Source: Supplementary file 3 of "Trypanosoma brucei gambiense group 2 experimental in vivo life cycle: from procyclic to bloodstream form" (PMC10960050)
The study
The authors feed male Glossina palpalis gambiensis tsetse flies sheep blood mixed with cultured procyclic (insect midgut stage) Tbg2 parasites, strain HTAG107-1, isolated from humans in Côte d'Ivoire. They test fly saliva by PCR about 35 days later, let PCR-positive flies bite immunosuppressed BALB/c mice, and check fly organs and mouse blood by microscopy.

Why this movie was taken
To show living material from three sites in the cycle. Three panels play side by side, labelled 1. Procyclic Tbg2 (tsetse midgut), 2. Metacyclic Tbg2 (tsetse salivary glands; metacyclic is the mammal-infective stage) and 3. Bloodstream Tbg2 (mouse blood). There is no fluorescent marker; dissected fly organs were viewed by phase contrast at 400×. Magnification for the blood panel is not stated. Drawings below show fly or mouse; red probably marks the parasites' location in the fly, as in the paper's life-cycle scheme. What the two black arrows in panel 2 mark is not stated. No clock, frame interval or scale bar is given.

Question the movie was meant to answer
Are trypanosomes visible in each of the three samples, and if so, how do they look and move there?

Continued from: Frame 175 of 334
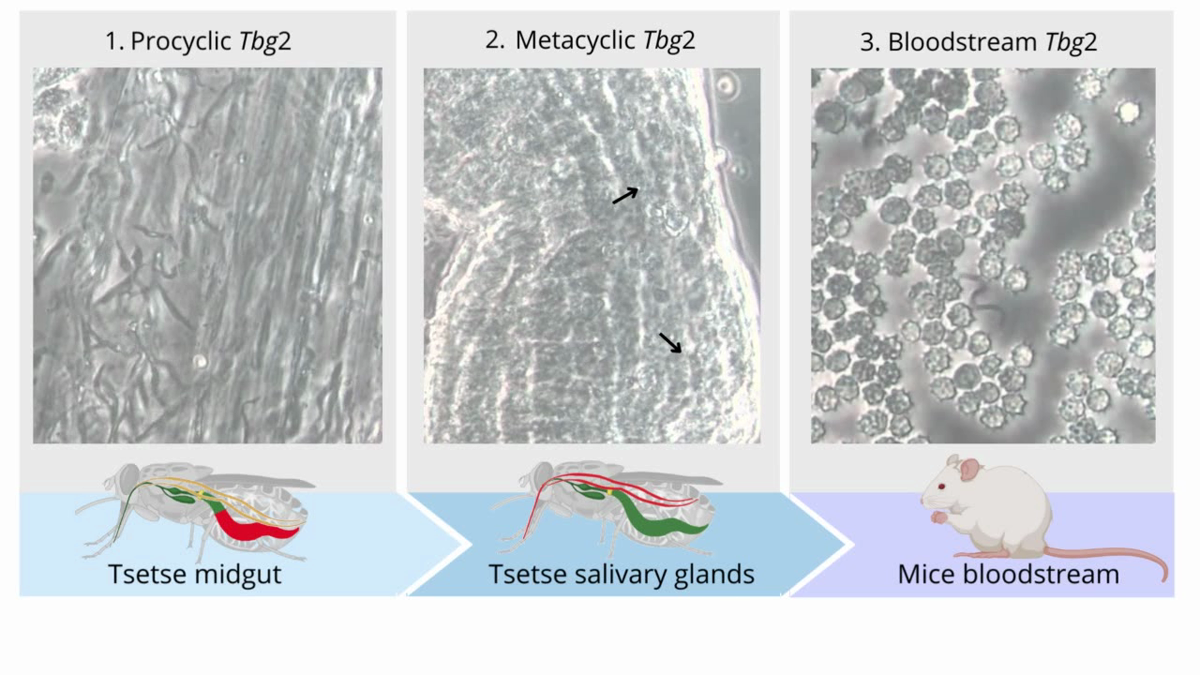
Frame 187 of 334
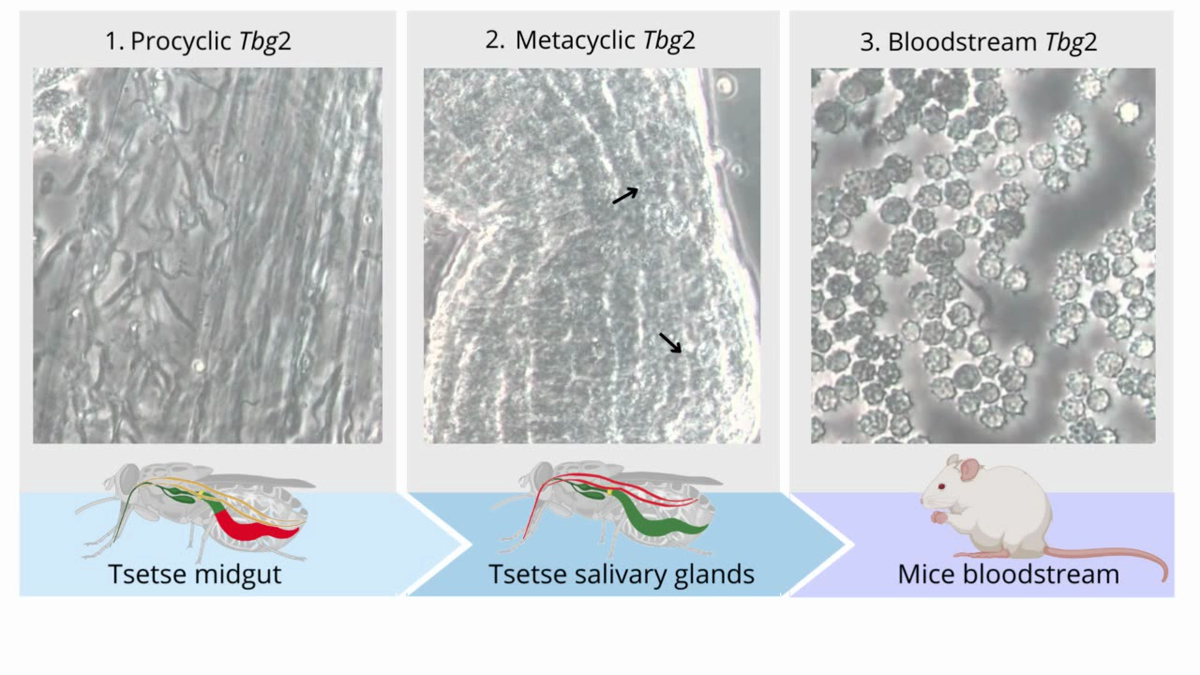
The midgut procyclics keep beating, and cells that had seemed pinned now change shape. The short, tapering body above the tangle bends into an L and then merges into a wavy outline, so it is more active than its earlier steadiness suggested. The long arm toward the granule holds its line for most of the interval, then pales and shortens, while the dark knob gives way to a bright, open loop. A curled cell unbending or tilting would explain this better than fixed debris, though a change of focus could contribute. Along the strand margin, a long, slender body becomes clear below the upper cluster, either extending there or rising into focus. The bright granule creeps along slightly while the inner strands stay put, so beating cells may be nudging it.

In the blood, the double bend opens out, and one thin, curved body then lies dark along the plasma edge, as a single trypanosome unbending would.

The salivary gland's bright detail near the upper arrow loses sharpness together with the surrounding texture. This is the small tissue and focus drift from the start of the restarted clip, replayed as in the note for frame 13, not a parasite leaving.

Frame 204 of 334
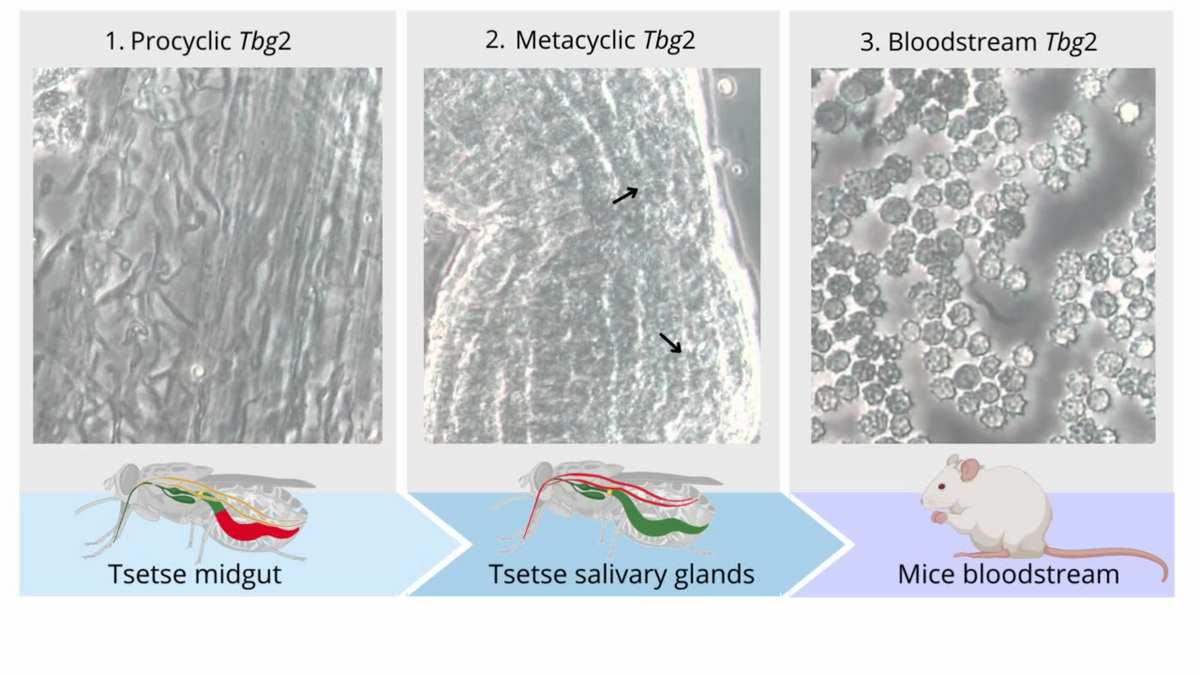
The midgut procyclics keep beating, and one cell along the strand margin now shows nearly its whole length. Below the upper cluster, a short piece with a hooked lower end gives way to a long, dark, wavy body that then bends only gently in place. This is probably one parasite straightening into the focal plane, although crossing cells lined up end to end could look similar. Around the tangle, bright points appear at several body ends and mostly fade by the end, as expected if the cells' tips curve up toward the viewer and back down. The long arm toward the granule remains traceable, so its earlier paling was probably tilt rather than departure.

In the blood, the probable trypanosome goes from a curved hook to a thin line, and ends as one long, wavy, tapering body reaching into the plasma. The red cells stay still, which again favours a single tethered cell over two.

The salivary gland changes little, with no traceable metacyclic.

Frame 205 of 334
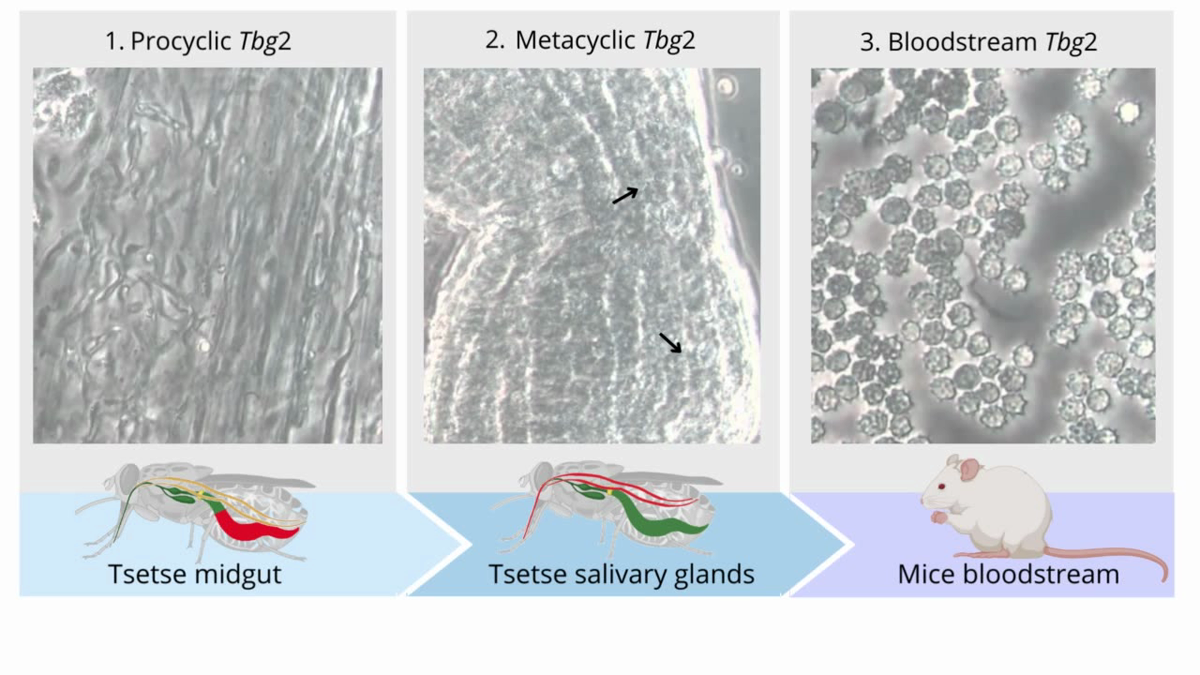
The midgut procyclics did not make this change themselves. From one frame to the next, the long wavy cell at the strand margin, the tangle and the upper cluster are all replaced, and the host strands, the bright granule and the granular tissue in the corner also shift or change detail. Flagellar beating reshapes single cells and could not rearrange parasites and host tissue together in one step. The new picture is the opening one, down to the individual bends of the parasites, so the midgut clip has restarted. No cell can be followed across the break, and midgut beating from here repeats earlier evidence rather than adding to it.

In the blood, the trypanosome bends only slightly and keeps its place among still red cells, consistent with continuous recording there. The salivary gland shows no real change and no traceable metacyclic.

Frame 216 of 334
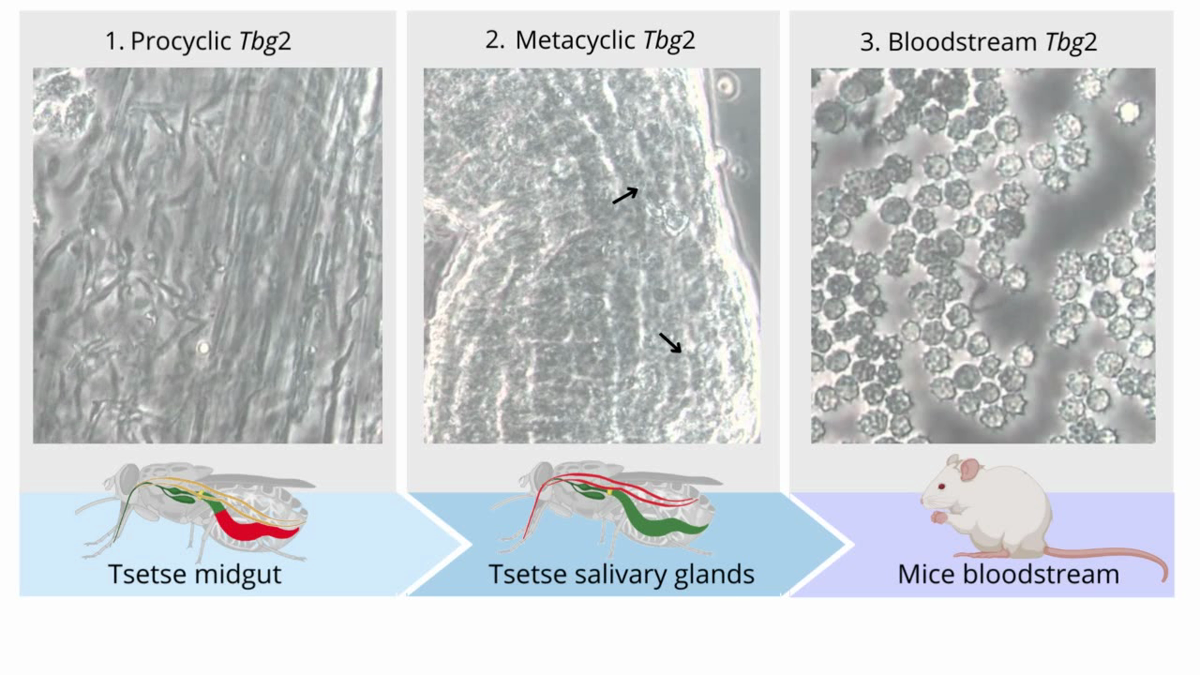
The midgut procyclics replay their opening beats after the restart, and the inner strands hold still again. In the upper cluster, an arched body unbends, re-forms its arch and ends nearly flat, meeting its neighbours at a bright junction, while a slender cell along the strand margin lengthens and then shortens. The tangle's two wide arms break into short, bent pieces around roughly the same centre. This is the same evidence as before: cells that bend vigorously while travelling little.

In the blood, which is not a replay, the trypanosome goes from a long, wavy body reaching into the plasma to a short, two-limbed shape at its edge. The limbs join in one sharp bend, so this is the same single cell.

In the salivary gland, curled bright detail sharpens again below the upper arrow while the wider texture and the material outside the gland's edge also change. The same refocusing occurred early in the movie, so it belongs to the replayed gland clip and is not metacyclic movement.

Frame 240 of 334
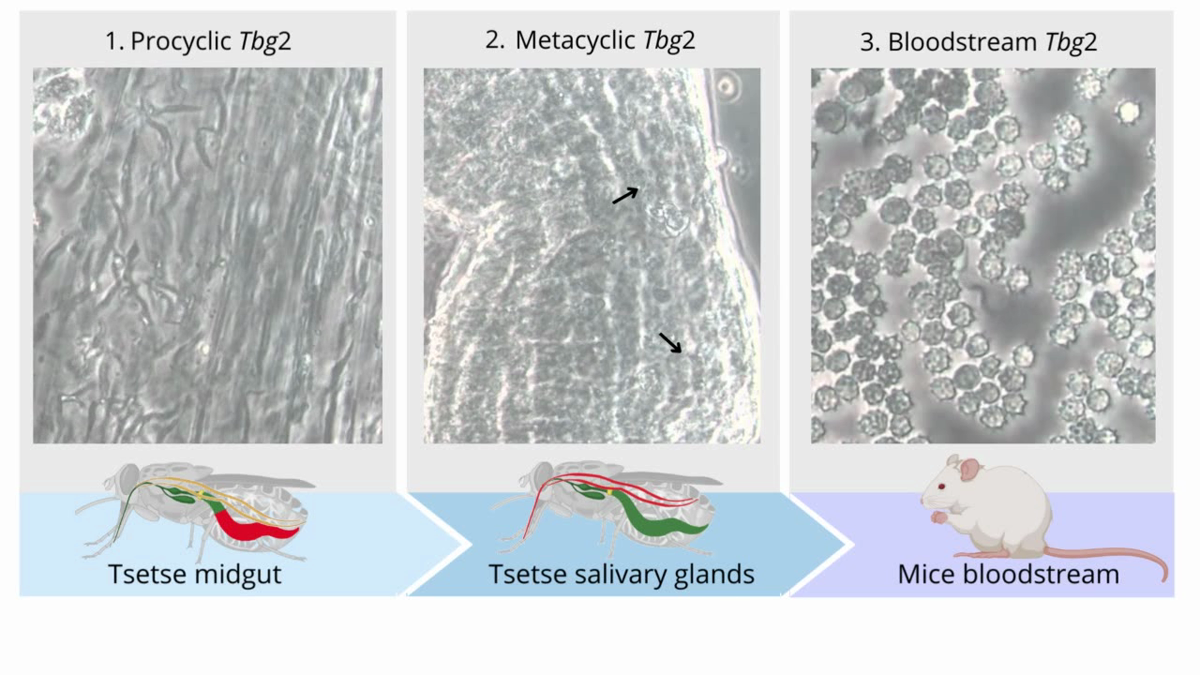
The midgut procyclics replay the stretch leading to frame 37, which allows a second look at the upper cluster. A straight, crosswise body at its top holds its place, while below it a forked pair closes into one hanging rod, reopens as an inverted V and ends as two bent bodies side by side, the one nearer the strands having kinked late. The bent bodies are probably neighbouring parasites bending independently; the straight one could be a weakly beating cell or a host fibre on which they snag. The tangle narrows its wide arms into a bright-centred cross near the same place, again bending with little net travel.

In the blood, the trypanosome first reaches into the plasma, then folds sharply, and by the end a part of it lies higher, in the channel between red cells above the gap, with only a hooked end in the plasma. It is beginning to move along the channel, so it is not simply tethered at one point.

The curled detail below the salivary gland's upper arrow sharpens as the replayed clip settles into focus, with no traceable metacyclic.

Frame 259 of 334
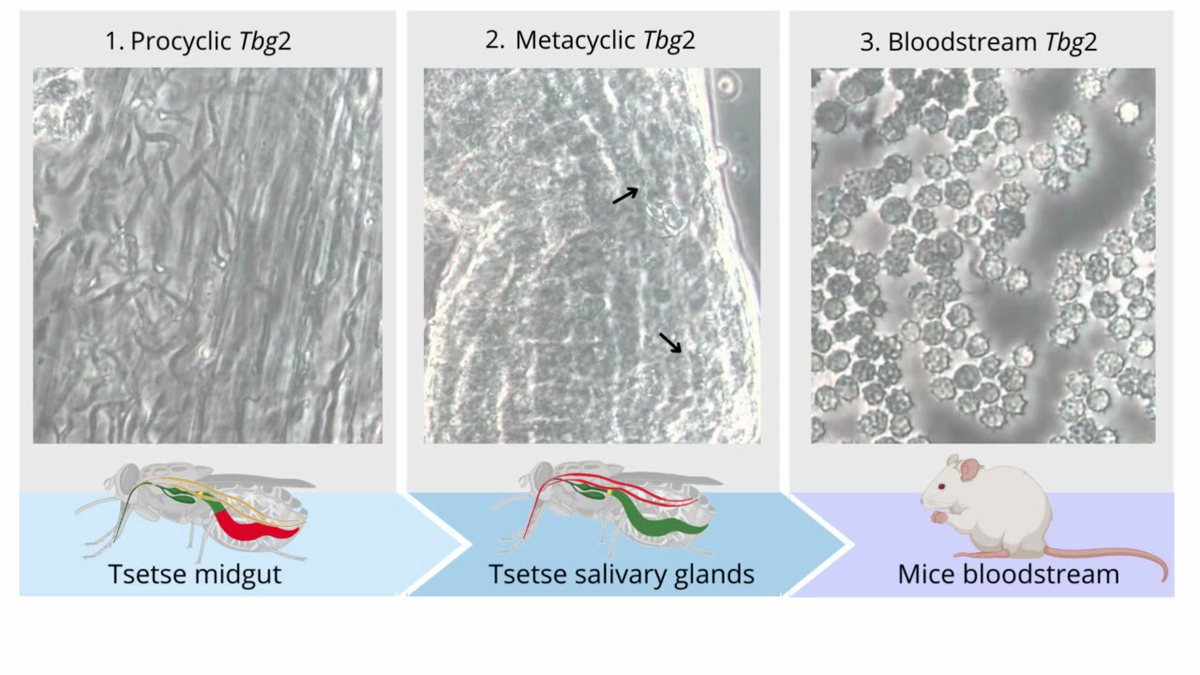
The midgut procyclics bend as strongly as before, still in replay. A slender body below the upper cluster extends along the strand margin, another crosses it, and together they end as the inverted V of the note for frame 55, so midgut beating here is not fresh evidence. The straight, crosswise body at the top gives way to a shorter, bent one slightly lower, which favours a parasite over the host fibre I had allowed, while the inner strands stay put.

In the blood, the trypanosome works its way out of the plasma and up between the red cells. From a hook with one end in the gap it threads into the narrow channel above, and it ends as a clear S-curve pressed alongside a crenated cell, with only its lower tip at the plasma edge. It has translocated, not just rocked in place. From other work, obstacles spaced like red cells help bloodstream trypanosomes swim directionally by giving the beat something to push on (PMC3499580).

The curled detail below the salivary gland's upper arrow stays in place while fine detail at the arrow tip keeps changing, with no traceable metacyclic.

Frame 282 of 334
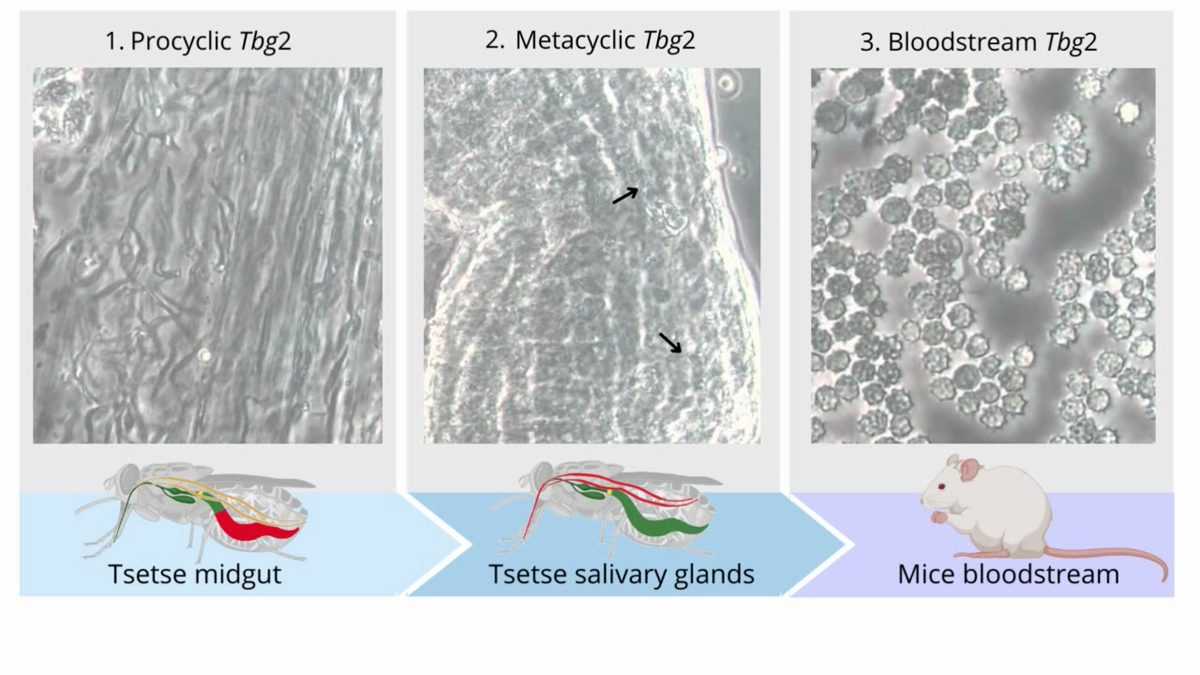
The midgut procyclics replay the sequence of the note for frame 73. The inverted V at the strand margin comes apart: the arm nearer the strands fades from the top down to a short remnant, while the other stays nearby as a dark, steep body. A slender body then reappears along the margin near its old position, so the fading was probably a beating cell tilting out of focus and back rather than leaving, though a second cell could have taken its place. The upper cluster loops and then breaks into short, bright-edged pieces, and the tangle re-forms its radiating arms, while the inner strands hold still.

In the blood, the trypanosome stays in the channel between red cells above the plasma gap, sending waves along its body. Its upper end now reaches beyond the large round cell there, about one and a half red-cell widths above where that end lay at frame 204, and only its lower tip shows faintly in the plasma. Its body fits the winding gaps between cells, which hardly move.

The patches beside the salivary gland's arrows keep changing in place, as they did the first time through; no metacyclic can be traced.

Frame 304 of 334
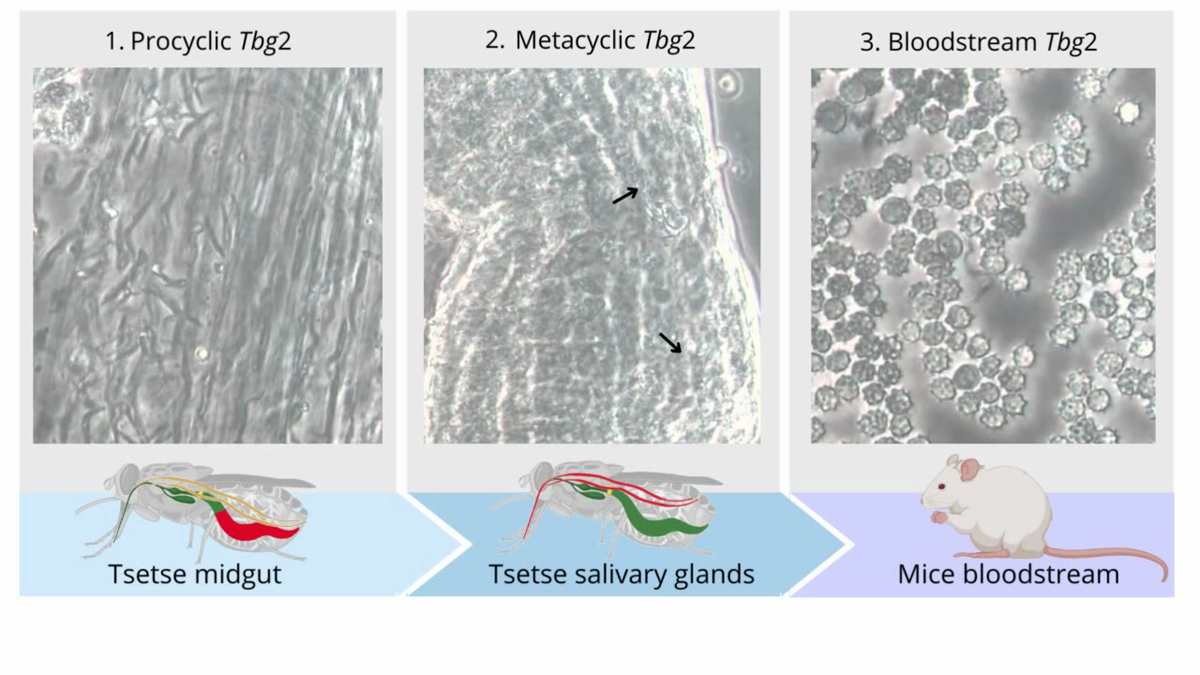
The midgut procyclics replay the sequence in the note for frame 97, down to a small, specific detail: a slender body above the tangle gains a bright spot at its upper end late on, then kinks below it while the spot stays near the same place. The replay allows a second look at the cell on the strand margin, which fades midway, returns in nearly the same line and pales again by the end. Such repeated returns favour one cell tilting through focus over a succession of swimmers. The tangle spreads into a star and loosens, and the upper cluster becomes angular and bright-edged, while the inner strands hold still.

In the blood, the trypanosome undulates in the channel between red cells and then comes back down it. Its upper end withdraws from beyond the round cell, and it ends folded at the mouth of the plasma gap, nudging the cell beside it. A change of beat direction could carry it back, as other work finds in tight spaces (PMC3499580), but the images do not show which end leads.

The salivary gland again shows change concentrated beside the arrows, with no traceable metacyclic.

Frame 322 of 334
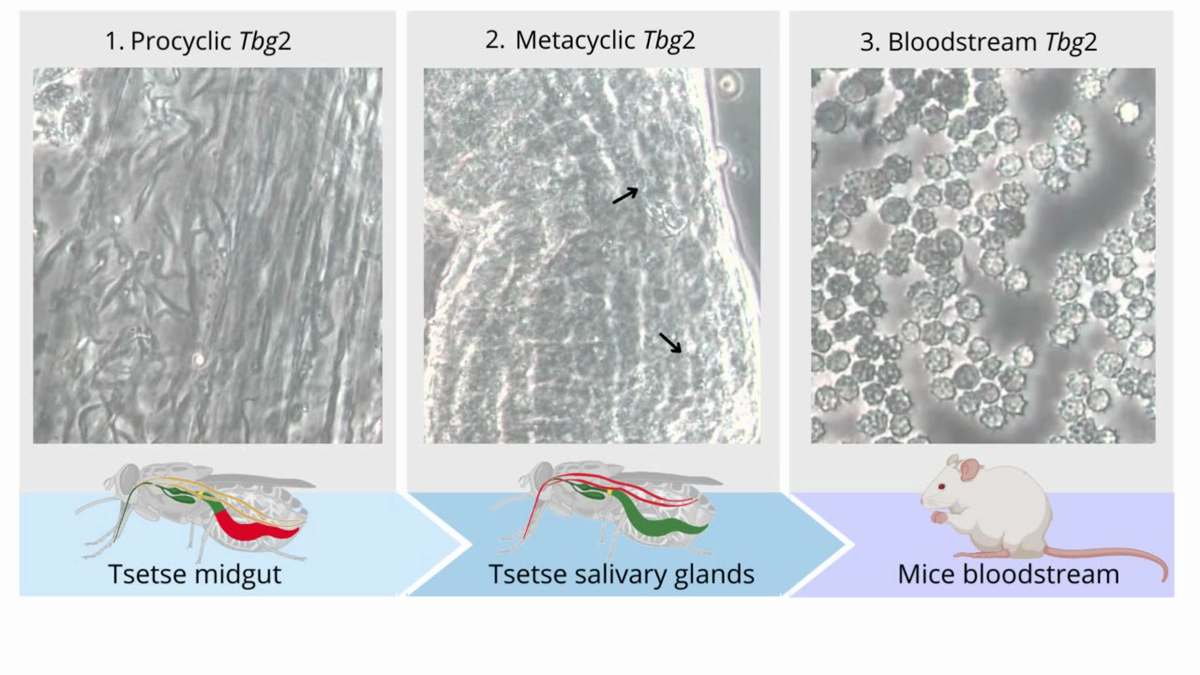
The midgut procyclics are still replaying recorded beating, now the sequence in the note for frame 119. The dark, looped body at the strand margin shortens, then passes through a small inverted V and fainter pieces, while the row of fine granules becomes clear and stays fixed beside it. This again fits a parasite bending away or out of focus over stationary host or gut material. In the tangle, the slender body with the bright tip curls into a hook, a long arm reaches toward the bright granule, and the arms then spread into a star and regroup. By the end, a pale outline bows among the outer strands, as it did before.

In the blood, the trypanosome leaves its long-held site. It bends down along the red cells bordering the gap, and the cell at the gap's lower rim is pushed out into the plasma by about a third of its width, opening a bright cleft behind it. The parasite's visible part then shortens from below, so it is probably burrowing beneath or between these cells.

The patches beside the salivary gland's arrows change in place, with no traceable metacyclic.

